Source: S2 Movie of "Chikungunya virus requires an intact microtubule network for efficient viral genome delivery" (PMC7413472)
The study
The authors follow single chikungunya virus (CHIKV) particles by live-cell epifluorescence microscopy as they enter BS-C-1 cells (green monkey kidney epithelium), and test whether the microtubule network matters early in infection.

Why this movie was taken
It is an example track from cells not stated to be drug-treated. Virus was added to the cells on the microscope at 37°C. Its membrane carries the lipophilic dye DiD (presumably the red signal), largely self-quenched; a sudden more than 2-fold rise in intensity is the criterion for membrane hemifusion. The coloured line is the particle's computed path, coded by time from purple (start) to red (end). Single panel on black; no cell outline, nucleus or scale bar is visible in the frames supplied. Recorded at 1 frame per s, played at 30 frames per s. The small clock under the colour bar appears to read 0:05:56 in the first usable frame and 0:15:54 in the last.

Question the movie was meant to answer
How does the particle move over time, and does its fluorescence intensity change, and if so when and where along the path?

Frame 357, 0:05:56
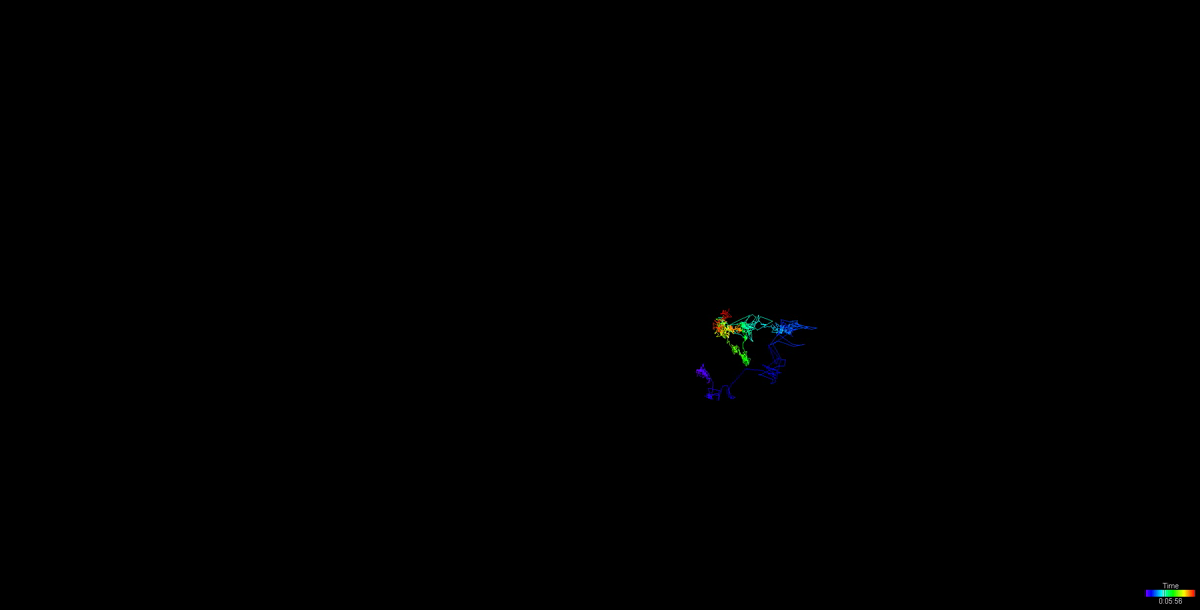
The system is a single chikungunya virus particle, about 70 nm across (PMC3265296), being handled by a living kidney epithelial cell. From other work, E2 spikes bind the cell surface, mostly clathrin-dependent endocytosis takes the virus in (PMC4517121), and endosome acidification triggers E1 to merge the viral and endosomal membranes. Hemifusion, the mixing of the outer leaflets, would let crowded DiD spread into the endosomal membrane and dequench, so the experiment asks where and when along the journey that happens, and whether microtubule-based carriage contributes.

The whole computed path is already drawn, and so far DiD follows its time code. The virus stays confined for about the first minute, probably attached to the surface or newly internalised, then moves in short bursts: it shifts at about 0:01:00, jumps within 4 s at about 0:01:42, and reaches the far cluster within 4 s at about 0:02:08. It stays confined there until nearly 0:05:00, then drifts back toward a middle cluster. Such bursts would fit an endosome carried by dynein or kinesin, but microtubules are unlabelled, and surface or actin-linked motion remains possible.

The envelope is visible from the start, dim for the first minute and then about steady, as expected for DiD that is largely but not fully quenched (PMC2592694). It flashes several-fold at 0:04:36 and, most strongly, at 0:05:54, and is missing at 0:04:22, 0:04:46 and 0:05:56. Each extreme lasts one frame, too brief for dye mixing, so there is no evident hemifusion; the dark moment at 0:05:56 is lost signal, not a quenched baseline.

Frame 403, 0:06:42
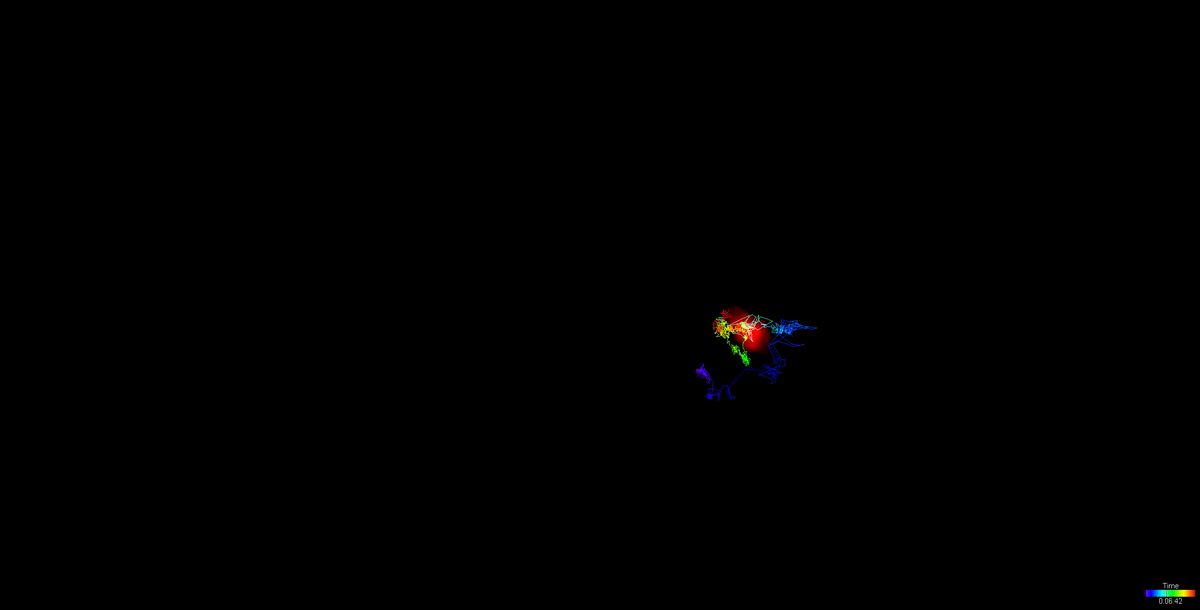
The virus probably continues as a dim, still largely quenched particle that makes a local excursion and returns. DiD is already back 2 s after 0:05:56, at about the level it had before the flash and dropout, and stays near or below that level to 0:06:42. The return therefore restores earlier brightness and does not report E1 merging the outer leaflets. Dequenching should leave DiD several-fold brighter than before, and it does not.

The particle shifts quickly from the middle cluster to the region where the path later ends, stays there from about 0:06:10 to 0:06:30, then shifts back to the middle cluster, mostly in the last 15 s. An excursion and return of this kind would fit an endosome pulled briefly by one motor and then by another, or one swinging on a tether; neither motors nor endosomes are labelled. The two-lobed outline was present at every earlier site with the same orientation, so it probably belongs to the blurred image of this one particle and not to a neighbour.

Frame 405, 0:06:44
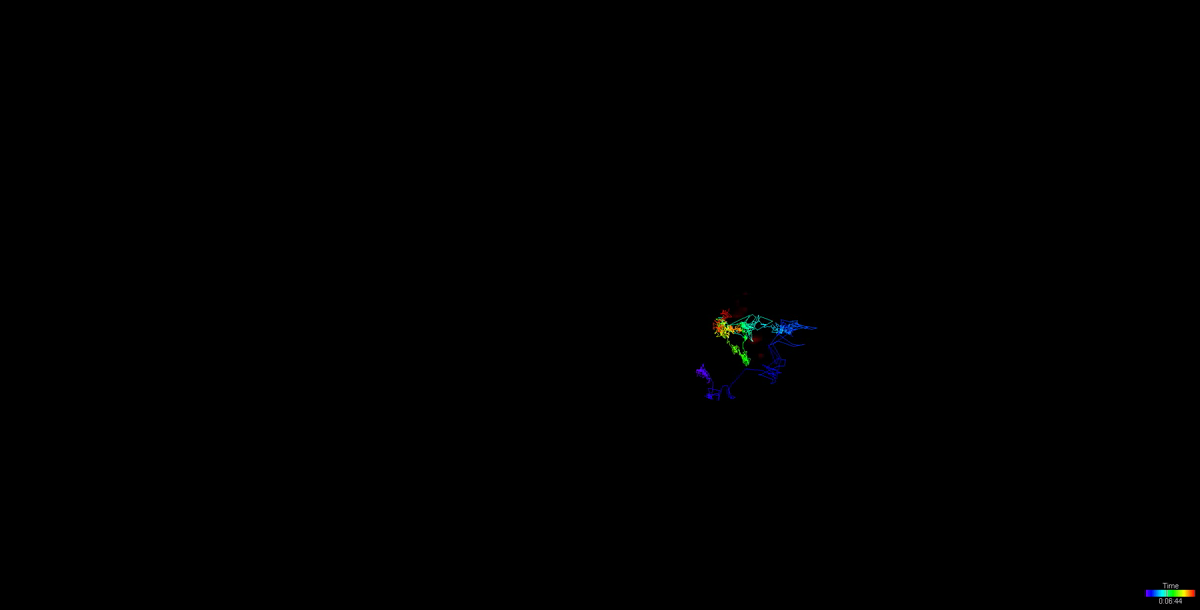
The virus has probably not changed; its DiD signal is lost for this moment. DiD falls from a bright body to a few faint patches within 2 s, too abruptly to read as a step of entry. Dye in a viral or endosomal membrane should stay with that membrane, bleaching is usually more gradual, and spread into a much larger membrane should leave a surrounding haze, which does not appear.

The same near-complete loss occurred at 0:04:22, 0:04:46 and 0:05:56, and each time DiD was back at its former level within 2 s. A short lapse in focus, illumination or recording is therefore likelier than a change in the particle. The faint patches are too weak to be read as other dyed particles, and no directed transport can be inferred from this interval.

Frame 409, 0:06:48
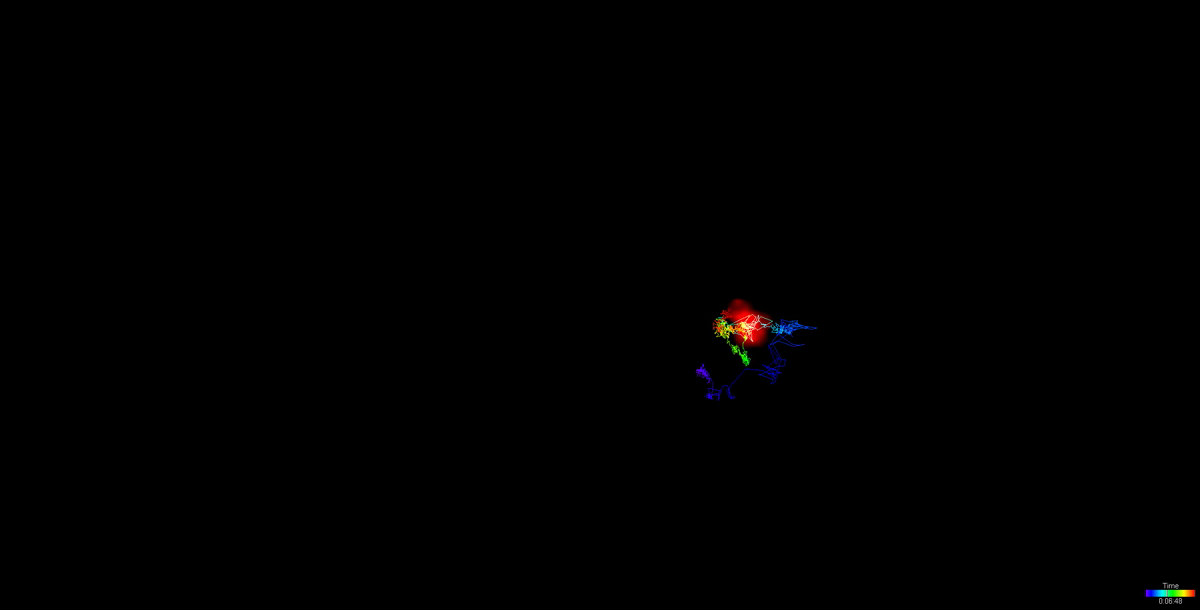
The virus's DiD was not lost. Its signal is largely back within 2 s, and by 0:06:48 it again has the brightness it had before the dropout, around the same middle cluster. The rise would pass a 2-fold test against the dark frame, yet it only restores the earlier level, so it reports no lipid mixing. Hemifusion has not been seen so far, and the envelope is probably still largely quenched.

The body regains its unequal two-lobed outline, with the weaker lobe lying off the computed path. That lobe has pointed the same way at every site the particle has visited, so it travels with the particle and probably comes from the optics, although a second dyed particle in the same compartment would also move with it. Reappearance at the same place indicates little net travel.

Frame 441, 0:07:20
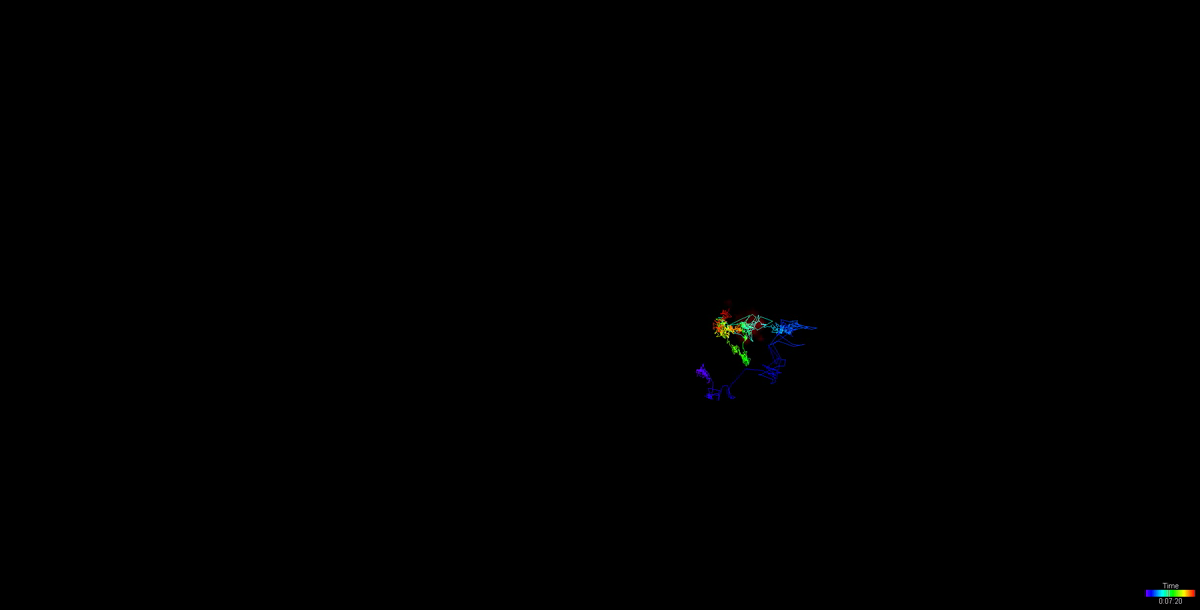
The virus, or the endosome carrying it, probably stays confined around the middle cluster with little net travel, which is where the path's time code also places it. The DiD body wobbles by less than its own width, shifting slightly toward the incoming part of the path by about 0:07:00 and back by 0:07:16. Movement on a tether, or short opposing motor-driven steps, could produce this. Its changing lobes do not show an endosome dividing.

DiD keeps a steady level until 0:07:18, then falls within 2 s to small faint patches. This is another abrupt loss, like those at 0:05:56 and 0:06:44, and argues against dilution, bleaching or any stage of fusion. The dropouts come at irregular intervals, from about 24 to 70 s, so they are not a regular artefact of video encoding; focus or illumination lapses are likelier. No rise above the earlier level occurs, so hemifusion is not seen.

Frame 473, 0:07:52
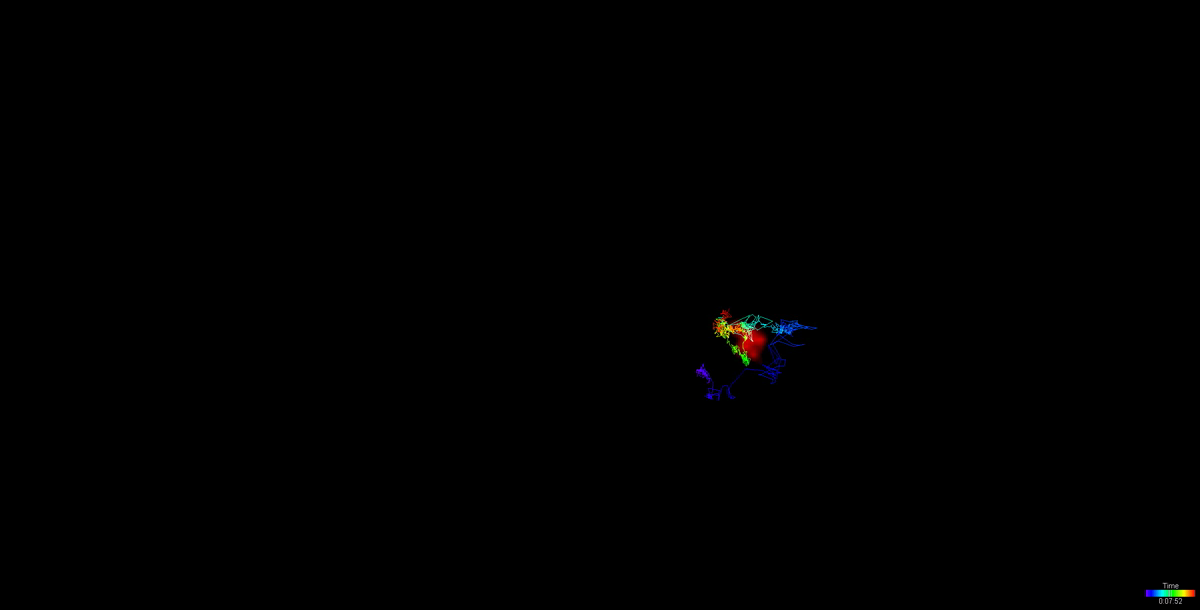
The virus, or the endosome carrying it, stays by the middle cluster but becomes lastingly dimmer. DiD is absent at 0:07:22, back by 0:07:24, then settles at roughly a third of its previous level for about 20 s and climbs only part of the way back by 0:07:52. Unlike the earlier dropouts, this dimming lasts. The particle may have moved deeper or out of focus, or some dye may have bleached; hemifusion would have done the opposite. The partial recovery stays below the earlier level, so it is no evidence of lipid mixing.

From about 0:07:40 the body shifts a little from the middle cluster toward the short connecting stretch, matching the path's time code. The shift is less than the body's own width, so it may be the start of a step or only local drift, and cannot show a motor-driven hop. A DiD patch on the path-end side of the body flickers for only 2 to 6 s at a time. Its side matches the weaker lobe carried since the start, so it is probably the uneven image of a dim particle, not a second one.

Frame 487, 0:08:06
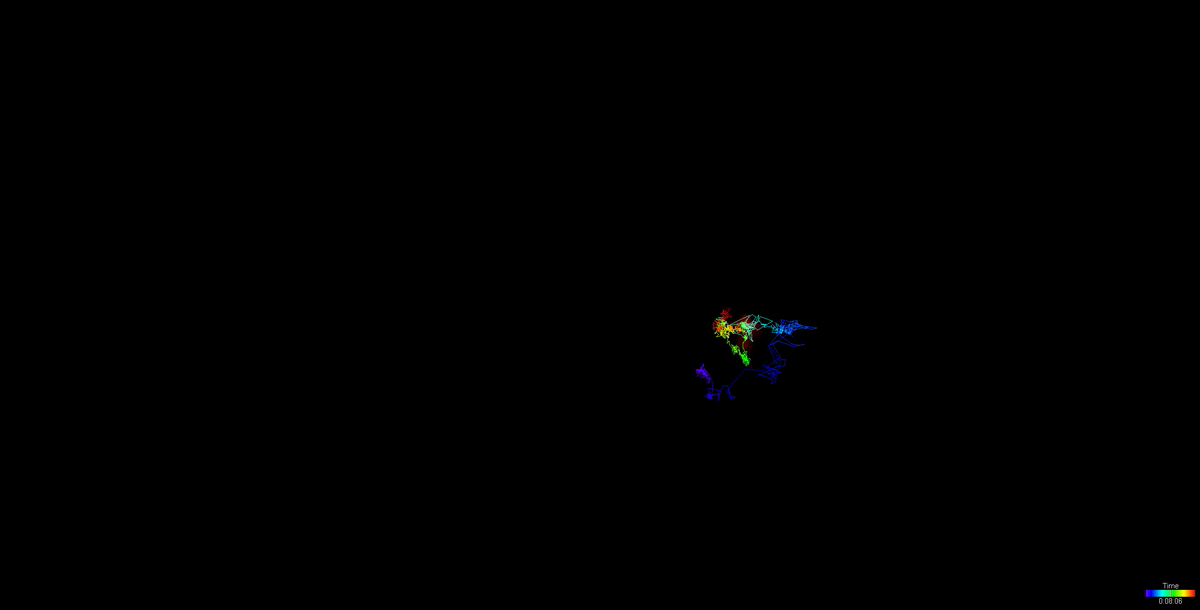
The virus, or the endosome carrying it, probably stays at the edge of the middle cluster, with only a short shift along the connecting stretch and back. The DiD body lies toward the next confined region at 0:07:54 and is against the middle cluster again by 0:08:02. A brief motor-driven step followed by reversal would fit, as would slack movement on a tether; the shift is too small to choose between them.

DiD then weakens from 0:08:02, breaking into patches by 0:08:04 and becoming barely visible by 0:08:06. A fall this quick points to focus or recording, not to dye diluting or an endosome dividing. The patch toward the path's end fades together with the main signal, as expected if both are parts of one dim, blurred particle. No rise goes beyond brightness seen before, so hemifusion has not been seen.

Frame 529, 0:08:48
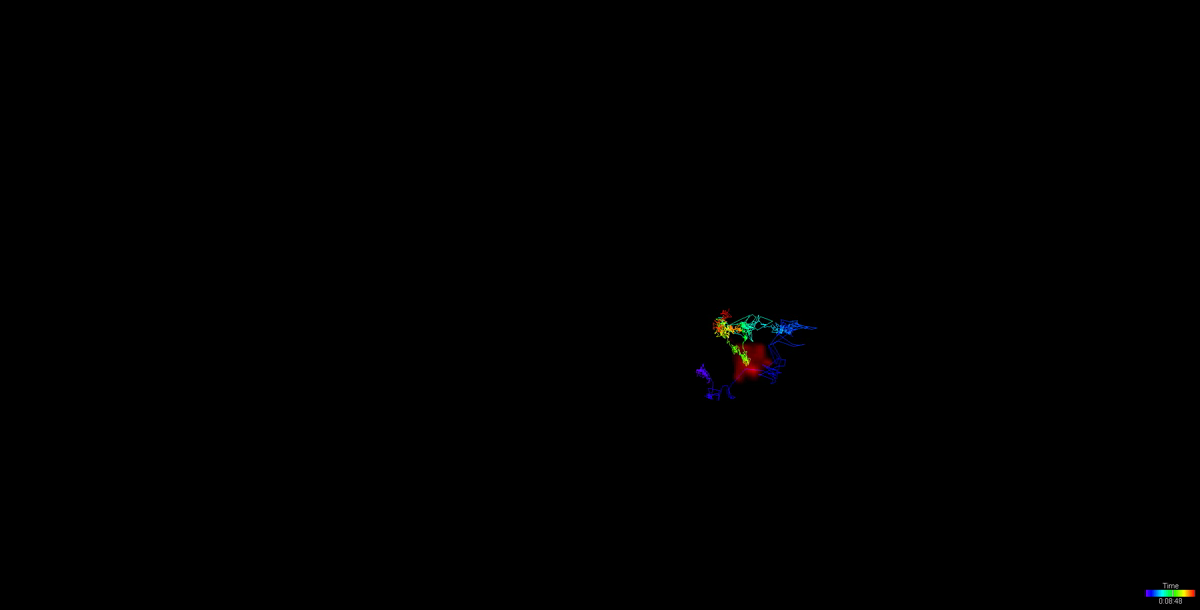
The virus, or the endosome carrying it, has now probably left the middle cluster and settled around the next confined region, where the path's time code also places it. DiD lies beside the connecting stretch at 0:08:12, stays very dim from about 0:08:14 to 0:08:28, and from 0:08:30 to 0:08:34 reappears around and just beyond the new region, where it remains at 0:08:48. Unlike the earlier excursion, this shift persists. A short microtubule run ending in tethering would fit, as would actin-linked movement, but the dim interval hides the crossing and its speed.

DiD brightens between 0:08:40 and 0:08:48, reaching little over half of the level it held at the middle cluster before 0:07:20. A particle returning toward focus explains that better than dequenching, which should take it above its former level. The body is broad and ragged, and weak patches come and go around it from frame to frame, as expected for a faint signal near the detection limit. They do not last long enough to count as other dyed particles.

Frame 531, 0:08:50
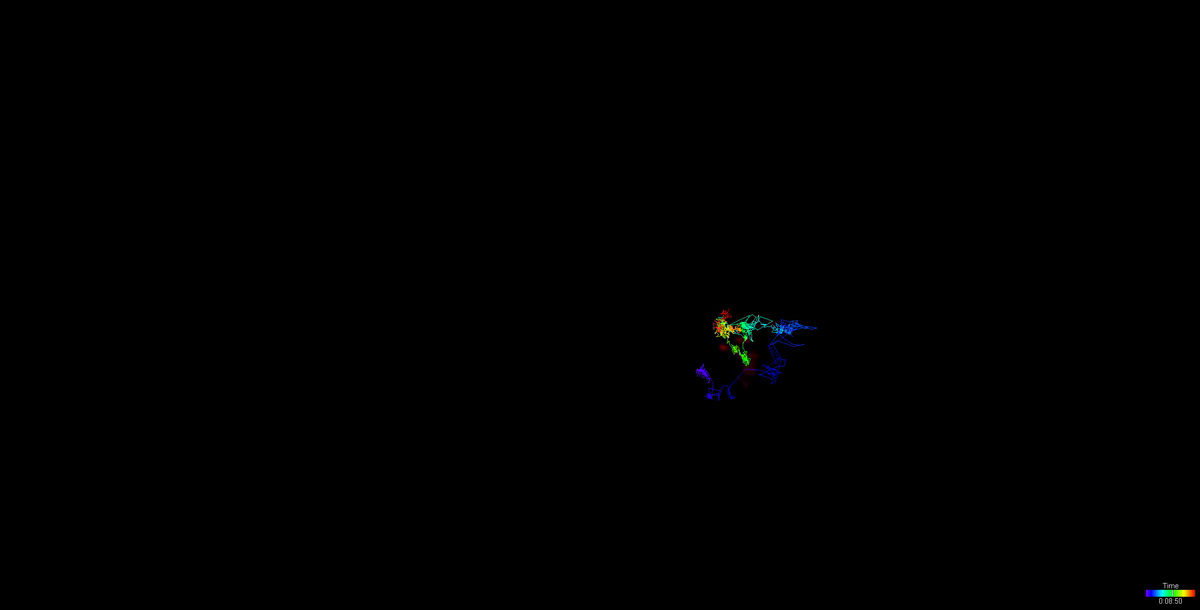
The virus, or the endosome carrying it, probably remains at its confined region; only its DiD signal drops. Within 2 s DiD falls about fivefold, from a broad body to faint patches, one still alongside that region. DiD released by lipid mixing should stay with the endosomal membrane, and dilution into a larger membrane should not leave separate spots, so this is a lapse in focus or recording like the earlier ones and not a step of fusion.

Two other weak patches, beside the path's next stretch and below the middle cluster, stand out once the main body has faded. At this brightness a single dim particle already breaks up into specks, so they need no other particles to explain them. Nothing shows the endosome splitting or dye being carried to these sites, and no directed transport can be read here.

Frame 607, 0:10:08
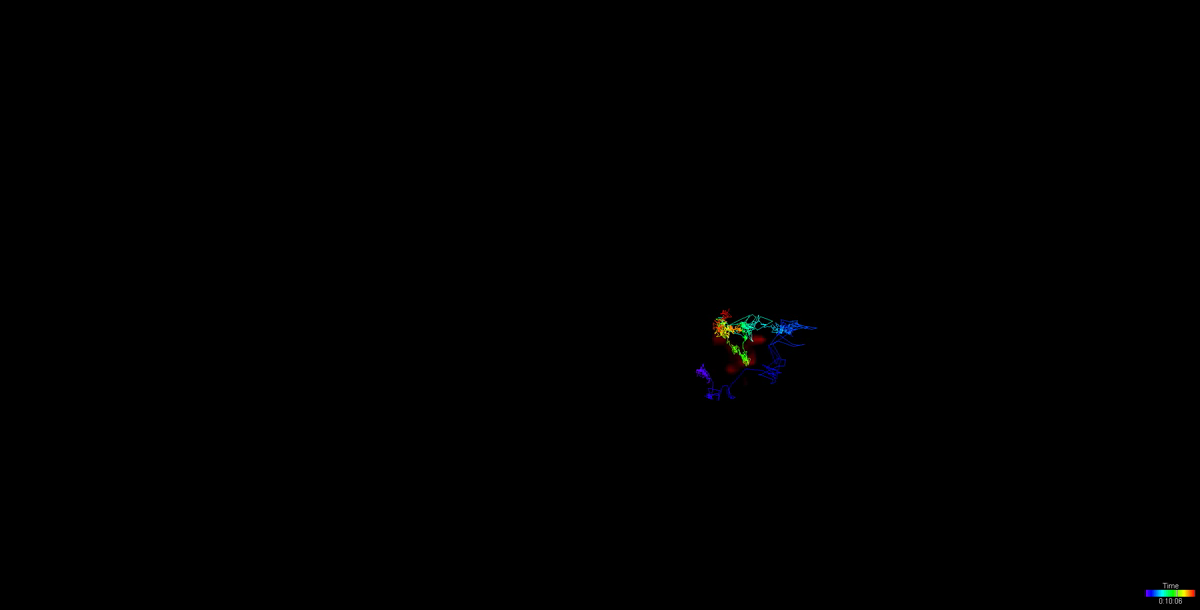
The virus, or the endosome carrying it, probably drifts slowly from the confined region along the next stretch toward the path's final cluster. The averaged DiD position lies at the confined region's edge until about 0:09:20 and part-way along the stretch by 0:09:40 to 0:10:06, in step with the path's time code. The shift is gradual and small, so local drift of a tethered compartment, or slow stop-start motor steps, fits better than a run.

DiD is at its faintest here, about a fifth of its level before 0:05:00. It flares briefly, as a compact spot at 0:09:04 that has gone 2 s later and again at 0:10:02, nearly as bright; none of these reaches the earlier level, so none reports lipid mixing. At 0:10:06 at least four separate patches are visible, but patches like these rarely survive to the next frame 2 s later. They are better read as one particle near the detection limit, probably out of focus, than as several particles gathering.

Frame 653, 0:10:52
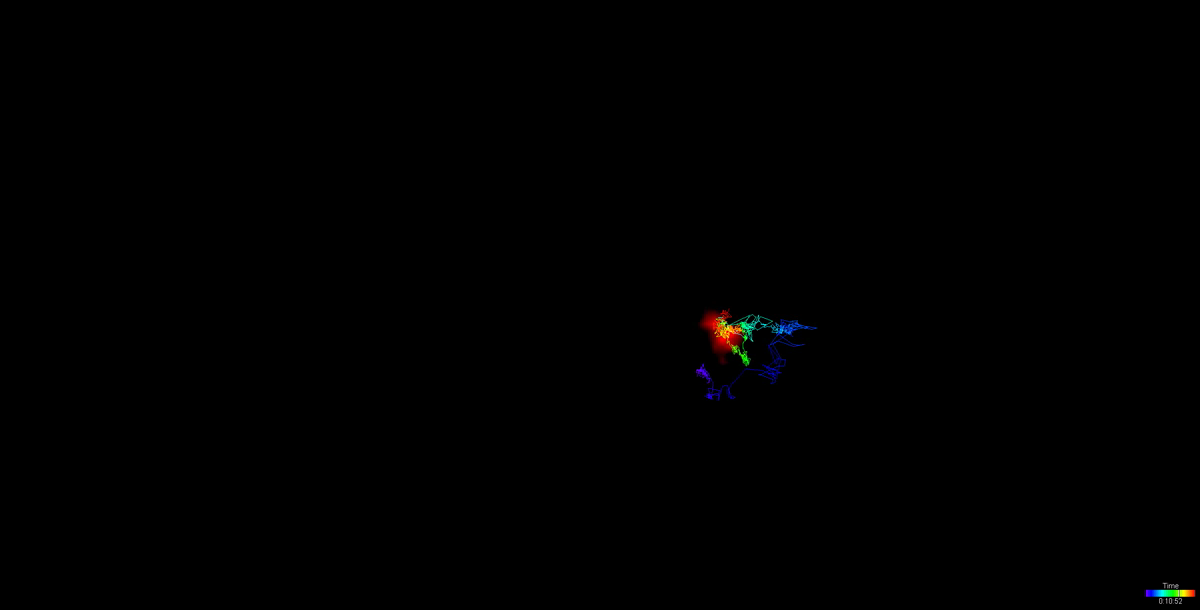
The virus, or the endosome carrying it, has probably moved on from the confined region and reached its final cluster, in line with the path's time code. DiD almost disappears at 0:10:10, lies as weak patches along the connecting stretch until about 0:10:20, and from about 0:10:26 stays at the final cluster. A short motor-driven step ending in tethering would fit, but the body is so faint during the crossing that its speed cannot be read.

DiD then strengthens over about 24 s, with a bright core beside the cluster at 0:10:44 and a broad, lobed body by 0:10:52. It has only climbed back to somewhat over half of its level during the first five minutes. A particle returning toward focus explains a stepwise recovery of that size; hemifusion should carry DiD well above its old level, so this rise does not report it. The weaker lobe again lies on the outer side of the body, the same way as at every earlier site, so it is no sign of a second compartment.

